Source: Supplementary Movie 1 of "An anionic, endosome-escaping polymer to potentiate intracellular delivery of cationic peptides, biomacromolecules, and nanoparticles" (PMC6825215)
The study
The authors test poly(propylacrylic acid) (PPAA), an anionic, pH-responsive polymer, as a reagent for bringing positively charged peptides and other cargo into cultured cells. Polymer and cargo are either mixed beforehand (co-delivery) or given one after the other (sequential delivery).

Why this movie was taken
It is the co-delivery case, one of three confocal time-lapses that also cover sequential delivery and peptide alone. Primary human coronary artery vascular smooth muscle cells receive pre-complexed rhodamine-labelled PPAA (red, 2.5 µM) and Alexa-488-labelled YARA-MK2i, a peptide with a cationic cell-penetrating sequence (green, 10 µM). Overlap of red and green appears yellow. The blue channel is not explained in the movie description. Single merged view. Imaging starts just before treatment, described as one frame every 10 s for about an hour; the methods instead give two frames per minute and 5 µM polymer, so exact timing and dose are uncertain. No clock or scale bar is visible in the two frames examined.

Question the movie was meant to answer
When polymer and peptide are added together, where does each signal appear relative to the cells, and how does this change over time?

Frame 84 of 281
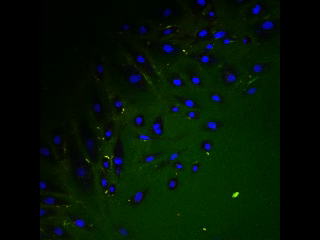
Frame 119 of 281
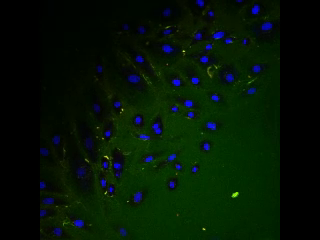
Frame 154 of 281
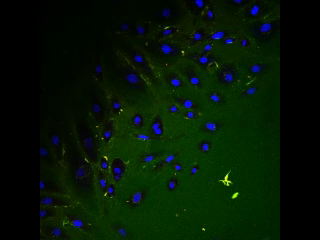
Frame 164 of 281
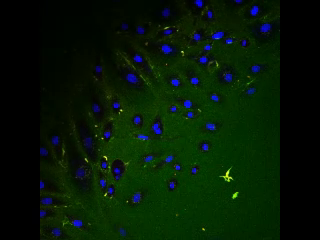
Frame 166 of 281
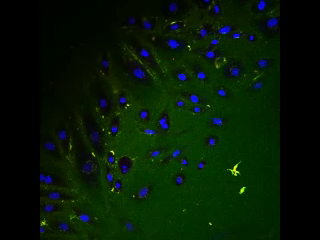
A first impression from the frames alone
A labelled sheet peels away from a cell, curls, folds into a clump, and changes its peptide-to-PPAA balance. Frames show a PPAA-rich patch beside the broad cell's nucleus at about 84-89. It becomes a curled sheet carrying both labels (97-164), then a compact clump by the next nucleus (about 178 onward) that again looks PPAA-rich to the end. Established knowledge: cationic peptide binds the anionic polymer by charge. Inference: complexes may form a coherent film on membrane or matrix that cells can shed, and the film may gain and then lose peptide while keeping polymer. The background predicts particles and uptake, not films. A fold seen edge-on, or sequential channel scanning during motion, could also change the apparent balance.

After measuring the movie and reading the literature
One drifting polymer–peptide clump; peeling not shown
In one event, a curved scrap carrying both polymer and peptide appears over one cell, slides sideways and collapses beside the next; it could be a clump from the fluid or a film lifted off the cell, the movie cannot tell which for certain, and its colour change does not show that peptide was gained and lost.

What cannot be tested comes first: there is no z-stack, membrane dye or second co-delivery movie, so where this object came from is inferred, and everything below concerns one event.

PPAA and a cationic peptide form complexes by charge, and such complexes may clump, settle and stick to cells. The first reader instead proposed a labelled film peeling off a cell and changing its peptide content.

The object is real. In frames 60-81 nothing exceeds baseline in its region; from 82 a dim, mostly red patch lies over the nucleus of a dark cell, and within about seven native images a bright curved band carries both labels. It moves left by about 14 pixels, forms a ring beside the next cell, and becomes two spots after 172.

Peeling is not shown. The cell bears no in-plane film beforehand, and its dark outline changes little during departure. Two other large yellow objects arrive in cell-free fluid in the same movie, at 52 and 136, the second branched and flexible. A small particle slides the same way earlier. A large red object arrives in the polymer-alone phase of Movie 2, and none in the peptide-alone movie. A drifting aggregate is therefore my preferred reading, at about 60%.

Several results speak against it. The object was not traced into the fluid. A faint labelled spot already sat on the cell margin where its upper end appeared. The apparent sharpening, once divided by brightness, is absent. Only one of the two fluid arrivals was blurred first. Lifting from the upper membrane stays at about 20%.

The colour story is weaker. An early fall in red/green appears with every background, but its size varies, and the star at 136 shifts by a third in one native image in the opposite direction. Late, the left spot is red-rich and the right spot is not; the whole is 0.9-1.3. Seven immobile deposits have steady medians but range 0.68-1.35, and background choice alone moves the left spot between about 1.0 and 2.0. Uptake or loss of peptide is untested. The collapse follows a splice at 165/166, but its cause is unknown.

The paper does not describe the object in the text and figures opened, including Fig. 3 and Supplementary Figs 5, 15 and 16. Related peptides give multimodal, sometimes micrometre-sized complexes, and settling of polyelectrolyte aggregates on cells is known from PMC5341125. Left as new is a single filmed example, of low interest.

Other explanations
1. Film lifted from the upper surface or margin of the dark cell, about 20%. For: it is first seen over that cell, beside a pre-existing marginal spot that might be an anchor, and leaves as one curved piece. Against: no film in plane before 82, no visible tether, cell outline little changed during departure. Not excluded, because the upper membrane is out of plane.
2. Labelled ruffle, process or dying-cell remnant, about 10%. For: hood or ring shape against the neighbour. Against: no nucleus moves with it by eye.
3. Matrix strand pulled loose, about 9%. For: labelled lines lie at cell margins. Against: none seen at that place before.
4. Codec or display artefact, about 1% for the object (both colours, almost 200 frames). For the colour swing, a large measurement share is likely.

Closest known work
Nearest opened: PMC5341125 (passages). Same: charged complexes grow in serum-free medium and settle on cells, smooth muscle cells included. Different: PEI-DNA, measured by DLS and expression; serum blunted growth there, and this paper's related imaging used 1% FBS. No images of flexible scraps.
PMC6825215 (source, opened): same reagents, complexes and membrane coating reported, this object not.
PMC5335923 (opening only): Tat-quantum dot aggregates on cell surfaces; no peeling.
A check (titles and openings only) gave no peeling polymer film on living cells; one query, so weak.
Left as new: only a single filmed case of a flexible two-label scrap moving from one cell to another.

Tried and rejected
Drift as the cause: rejected after registration on nuclei. A check returned no output; repeated as 18 and 19. Exact peptide-loss figures: rejected, three backgrounds disagree. Red-first as a mark of arrival: rejected, the star at 136 came green-first. Sharpening by gradient: rejected, it scales with brightness. The second particle track after 172 jumps to a fixed deposit and is discarded. A precursor in the fluid before 82 was looked for around the cell and not found, which also leaves the fluid origin unproven. New-object detector: it finds the known arrivals near 52 and 138-144. Medium exchange at 166 in Movie 1: not established, since mean green rises from 23.8 (161) to 25.3 (166) instead of falling.

